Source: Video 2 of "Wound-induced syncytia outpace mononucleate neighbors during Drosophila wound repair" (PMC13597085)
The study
The authors make laser wounds in the notum epithelium of living Drosophila pupae, about 15-18 h after puparium formation. This tissue is a single layer of diploid cells that can still divide. They film how the cells around the wound behave during repair.

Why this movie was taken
It follows individual labelled cells near a wound. Scattered cells or small groups express cytoplasmic GFP (green), switched on at random by heat-shock flip-out Gal4; brightness varies from cell to cell. Cell borders are labelled in all epithelial cells with p120ctn-RFP, an adherens junction protein (red/orange). Single panel, spinning-disc confocal. The first frame is marked "Pre-wound" and has an arrow pointing to one cell border to watch; W marks the wound region. Later frames carry a clock (hr:min); the last reads 02:50, although the caption says 2 h 10 min. The usual schedule was every 2 min for 30 min after wounding, then every 10 min, so the interval is probably not constant. Some frames are repeats. Scale bar 10 µm.

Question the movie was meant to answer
After wounding, what happens to the cytoplasmic GFP and to the borders of the labelled cells and their neighbours, and when?

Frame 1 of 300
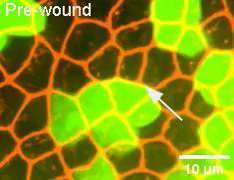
The pupal notum epithelium is an intact sheet of diploid cells, each sealed to its neighbours by a belt of adherens junctions near the apical surface. p120ctn-RFP binds cadherin in these belts and outlines the cells as a continuous network of roughly polygonal shapes, with no gap or wound-directed stretching. Lateral membranes normally keep each cytoplasm separate, and free GFP is too large to pass through gap junctions.

Flip-out Gal4 has switched on GFP in some cells and not others, and signal changes sharply between adjacent cells, including across the border marked by the arrow, between a bright cell and an unlabelled one. The cytoplasms therefore appear separate before injury. In a few places, such as the rounded end of a labelled cell beside the arrow, GFP extends past the junctional outline into a neighbour's apparent territory. This is probably a cell body tilted or spreading beneath its neighbour's apex, so partial overlap alone will not prove mixing.

The laser will test whether these compartments persist. GFP filling an unlabelled cell, diluting in its donor, and p120ctn loss from their shared border would together suggest cell fusion. Border loss alone could reflect junction remodelling, and GFP loss alone could reflect membrane damage, bleaching or death.

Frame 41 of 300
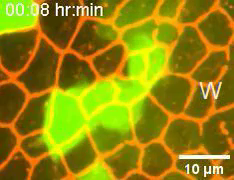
The laser has breached cells around W: by 2 min the bright cells there have lost most of their GFP, and the field fills with a haze that thins by 8 min, probably partly GFP washing away from torn membranes. Their p120ctn outlines outlast the cytoplasm, breaking up near the wound only as 8 min approaches, so a visible outline does not mean a living cell.

Farther out, surviving cells share or lose cytoplasm. The unlabelled cell across the arrowed border has filled with GFP by 2 min, far too fast for new expression. The border remains at least partly visible at 8 min, so cytoplasm probably passed through openings in the lateral membranes beneath the junctions, an early step consistent with fusion. Farther along the future margin, a bright cell and its unlabelled neighbour both carry the same faint GFP by 4 min, loss on one side and gain on the other, which suggests a second pair is mixing under its border.

The bright cell below the labelled group loses nearly all its GFP by 2 min but keeps its outline, while the large labelled cell, dim on one side before wounding, becomes evenly bright. The lower cell may have emptied into its neighbours, or leaked through a tear.

From 4 to 8 min, GFP slips out of register with the outlines. Apices probably shift over lagging bodies, so these soft-edged overlaps are not evidence of mixing.

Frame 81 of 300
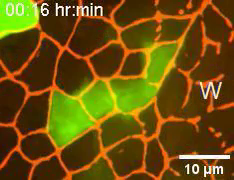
The surviving epithelium is separating from the damaged core and starting to dismantle some of its internal borders. Around W, p120ctn outlines break into branches and puncta, probably the remnants of dead cells' junctions, while the wound-facing borders of the surviving cells straighten into a nearly continuous margin. This suggests tension, perhaps from an actomyosin cable, which is not labelled here.

Between 14 and 16 min, a gap opens in the border between the two GFP-containing cells nearest the wound, leaving a stub at the margin. Other outlines are sharper then, so blur is an unlikely cause. With GFP on both sides, this fits fusion reaching the junctional belt, though junction remodelling remains possible. The faintly labelled pair farther along the margin follows the same course: its shared border is beaded by 14 min and broken into puncta by 16 min, with equal faint GFP on both sides. Other borders inside the labelled group stay continuous.

GFP now largely matches the apical outlines, and a small neighbour that had appeared labelled is dark, supporting temporary overlap there rather than mixing. The abrupt overall dimming at 16 min may partly reflect focus, so it is weak evidence for dilution.

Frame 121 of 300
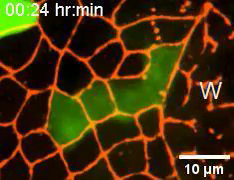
The two labelled cells nearest the wound now share one apical outline, probably a syncytium. The border remnant between them shortens to a nub by 20 min and to puncta on the wound margin by 24 min, while GFP stays continuous across the former boundary. Remodelling between separate cells would normally keep a junction between them, so fusion is now the stronger reading. The junctional belt was probably dismantled last, by p120ctn-cadherin removal or endocytosis, after cytoplasm had connected below it.

The pair farther along the margin, one bright and one unlabelled before wounding, is down to a few isolated puncta between its cells. Early GFP equalisation followed by belt loss repeats the sequence of the first pair, making a second fusion likely. The beaded border beside the small cell below the labelled group has instead become continuous, so beading alone does not predict loss. Borders between the other labelled cells also persist.

The merged cell's margin advances about 1 µm toward W. GFP fades throughout the group, but background falls too and neighbours do not fill, so bleaching or focus may contribute more than dilution.

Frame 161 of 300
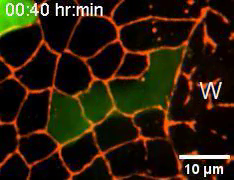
A third pair of cells is now taking apart its shared junction. Below the small marginal cell, the belt between an unlabelled cell and its wound-edge neighbour is continuous at 24 min, thins and beads at 26 min and ends freely by 28 min, and only a tapering stub remains at 40 min. Open space beyond the stub fits fusion better than a neighbour exchange, but without GFP on one side this movie cannot show that cytoplasm mixed.

The earlier syncytium is stable: no border reforms, and its last p120ctn remnant on the margin is nearly gone by 40 min, probably cleared by endocytosis. The puncta in the upper marginal cell also dwindle, supporting that second fusion. Both the syncytium and the small cell below it advance about 1 µm toward W, the latter broadening, so advance does not require fusion.

GFP spilling beneath the group's lower border disappears, confirming overlap there rather than transfer. Continued dimming, without clear neighbour filling, still does not show dilution.

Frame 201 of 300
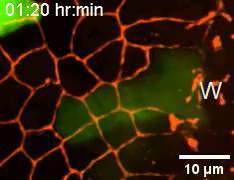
The repair front has shifted from holding a straight edge to spreading. The syncytium's wound-facing p120ctn belt persists until 60 min, breaks up by 70 min and is reduced to clumped debris by 80 min. Its GFP front advances about 4-6 µm toward W, mostly after 60 min, while its rear border moves only 1-2 µm, so the syncytium stretches. Loss of junctions with dead cells probably frees this edge, perhaps to crawl by actin protrusions, which are not labelled here.

The third pair's stub breaks into puncta by 50 min and is gone by 80 min with no border reforming, strengthening the case for fusion. The syncytium's borders with its upper and lower marginal neighbours thin near the wound, possibly through stretching or a change of focus.

At 80 min, GFP crosses the whole group's lower border as a soft-edged band, even beside cells with intact outlines. This probably reflects apices shifting over tilted bodies, so GFP in the small marginal cell does not yet show mixing.

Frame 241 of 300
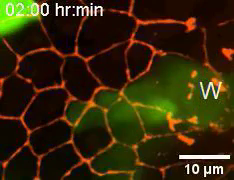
The syncytium is closing the wound and starting to rebuild its edge. Its GFP front advances at least another 6 µm, past old p120ctn clumps that barely move, so the cell probably crawls beneath dead-cell debris. By 90 min a p120ctn line marks the upper marginal neighbour's wound-facing edge. The syncytium's thin upper border still ends freely about 2 µm short of it at 120 min, so the two fronts probably advance before a belt joins them; that neighbour gains no clear GFP.

The two labelled cells behind the syncytium lose more than half of their apical area, from about 35-45 µm² each to about 17 µm², mostly after 90-100 min, and their shared border shrinks nearly to a point. Their GFP increasingly lies under the cells below. They may be constricting apically and exchanging neighbours, or giving their contents to neighbours through lateral openings while their apices shrink.

Two kinds of GFP appear below. A never-labelled cell shows only a soft-edged band, which fits an overlapping body. The cell beside it, and another farther down, fill evenly to their outlines by 120 min. Both were labelled before wounding and had faded, so renewed expression or transfer could refill them. GFP is brightest across the small marginal cell's persistent upper border, probably from thicker, overlapping bodies.

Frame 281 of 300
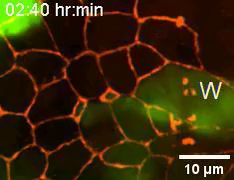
The syncytium is resealing toward W while opening at its rear. Its upper border ended freely at 130 min and meets the upper neighbour's wound-facing junction at 150 min. The p120ctn line then extends past W, probably a new adherens belt with a cell across the wound. At the rear, the border with the evenly GFP-filled cell below is strong until 140 min, thins by 150 min and has a faint gap by 160 min, while the small marginal cell's border beside it stays sharp. That cell may be joining the syncytium. In larvae, peripheral cells likewise fuse later with a central syncytium (PMC479041).

The two labelled cells behind the syncytium end as tiny, separated rings of about 4-6 µm² with dense p120ctn, and the cells above and below now touch between them. GFP in the never-labelled cell below grades off softly. In another movie of this study, an actin-GFP cell shared signal with neighbours within minutes and shrank hours later, so donation by shrinking cells is plausible here. Delamination fits too, since extrusion in this tissue also begins with apical constriction (PMC9233712).

The small marginal cell's lower border fades from 150 min, leaving its rear border with a free end and a gap to the vertex below. This may be another fusion starting, though loss of focus is possible.

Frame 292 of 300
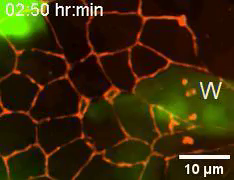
The syncytium is probably gaining another cell at its rear while other wound-edge junctions consolidate. Its border with the GFP-filled cell below, already gapped, is now barely detectable from the shrunken ring's side to the small marginal cell's corner, and GFP passes across without a step. The small marginal cell's outline beside it is sharp, so focus alone is an unlikely cause, but one time point cannot show that the loss lasts.

Fusion of the small marginal cell itself is not supported. p120ctn again traces its lower border, its rear border meets that line, and the cell below regains an outline, so the earlier gap was probably focus loss or remodelling. Its upper border also sharpens, while the bright GFP patch that lay beneath it now sits mostly on the syncytium's side, favouring overlapping bodies over transfer.

Within the syncytium, GFP resolves into two rounded bright areas about 4-5 µm wide. These may be two nuclei, as free GFP enters nuclei, but thicker cytoplasm is possible without a nuclear marker. The two shrinking cells persist as tiny rings; donation and delamination remain unresolved. New gaps in the upper neighbour's wound-facing border and far from the wound are scattered and sudden, so they may reflect an uneven focal plane.

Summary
The notum epithelium is a sheet of separate cytoplasms joined by adherens belts. Wounding breached cells around W and appears to have opened connections between survivors. By 2 min, GFP filled the unlabelled cell across the arrowed border, too fast for new expression, while p120ctn still marked that border. The belt gapped at 14-16 min, shrank to puncta by 24 min and never reformed, leaving one probable syncytium. A second pair, one cell bright and one unlabelled before wounding, carried equal faint GFP by 4 min and lost its belt by about 16-24 min. A third pair's border broke at 26-28 min, judged by border loss alone. The surviving cells first held a straight margin. After 60 min the syncytium's wound-facing belt broke up and its GFP front spread at least 10 µm by 120 min, probably by crawling beneath persistent junctional debris. New p120ctn lines sealed it toward W by 150-170 min. From about 90-100 min, two labelled cells behind it shrank to tiny apical rings as GFP spread beneath adjacent cells. At 150-170 min the syncytium's border with a GFP-filled cell at its rear faded away, probably a later fusion.

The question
Partly answered. For the arrowed pair the answer is fairly clear: GFP crossed by 2 min (before frame 41), the border opened at 14-16 min (frame 81), and one GFP-filled outline remained at 40 min (frame 161). Rapid filling followed by permanent border loss makes fusion the best reading, although membranes were not labelled; fusion near such wounds has been reported in this tissue (PMC10943363). Dilution of the arrowed donor is unproven, because its signal is saturated early and spillage, bleaching and focus also changed brightness. The second pair is better evidence of sharing, with GFP falling in one cell and rising in the other to the same level. One bright cell below the group was almost empty by 2 min yet kept its outline, through donation or leakage, and was evenly GFP-filled again by 120 min. For the shrinking cells (frames 241 and 292), late GFP beneath neighbours leaves donation, overlap and delamination unresolved.

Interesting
1. Cytoplasm apparently mixed at least 12 min before the adherens belt opened. Lateral membranes may fuse first, with p120ctn-cadherin removed later. Moderately sure. Film a membrane marker in side view with photoactivated GFP in one cell, and test whether blocking endocytosis preserves the belt.

2. The two shrinking cells kept dense p120ctn rings while GFP appeared under neighbours with intact outlines. They may donate cytoplasm without border breakdown, or delaminate. Another movie of this study, in which an actin-GFP cell shared signal early and shrank later, favours donation. Still unsure here, because the evenly refilled cells were themselves labelled before wounding and may have made new GFP. Label nuclei and membranes, image in depth, and photobleach GFP in the recipient: recovery from the shrinking cell would show continuity.

3. The syncytium advanced strongly only after its wound-facing belt broke up, more than half an hour after the shared border was lost. Detachment from dead cells may limit its movement more than fusion does, and pooled cytoplasm may help it spread. The timing is fairly sure, the cause a guess. Compare actin and speed in fused and unfused edge cells, and sever the belt early by laser.

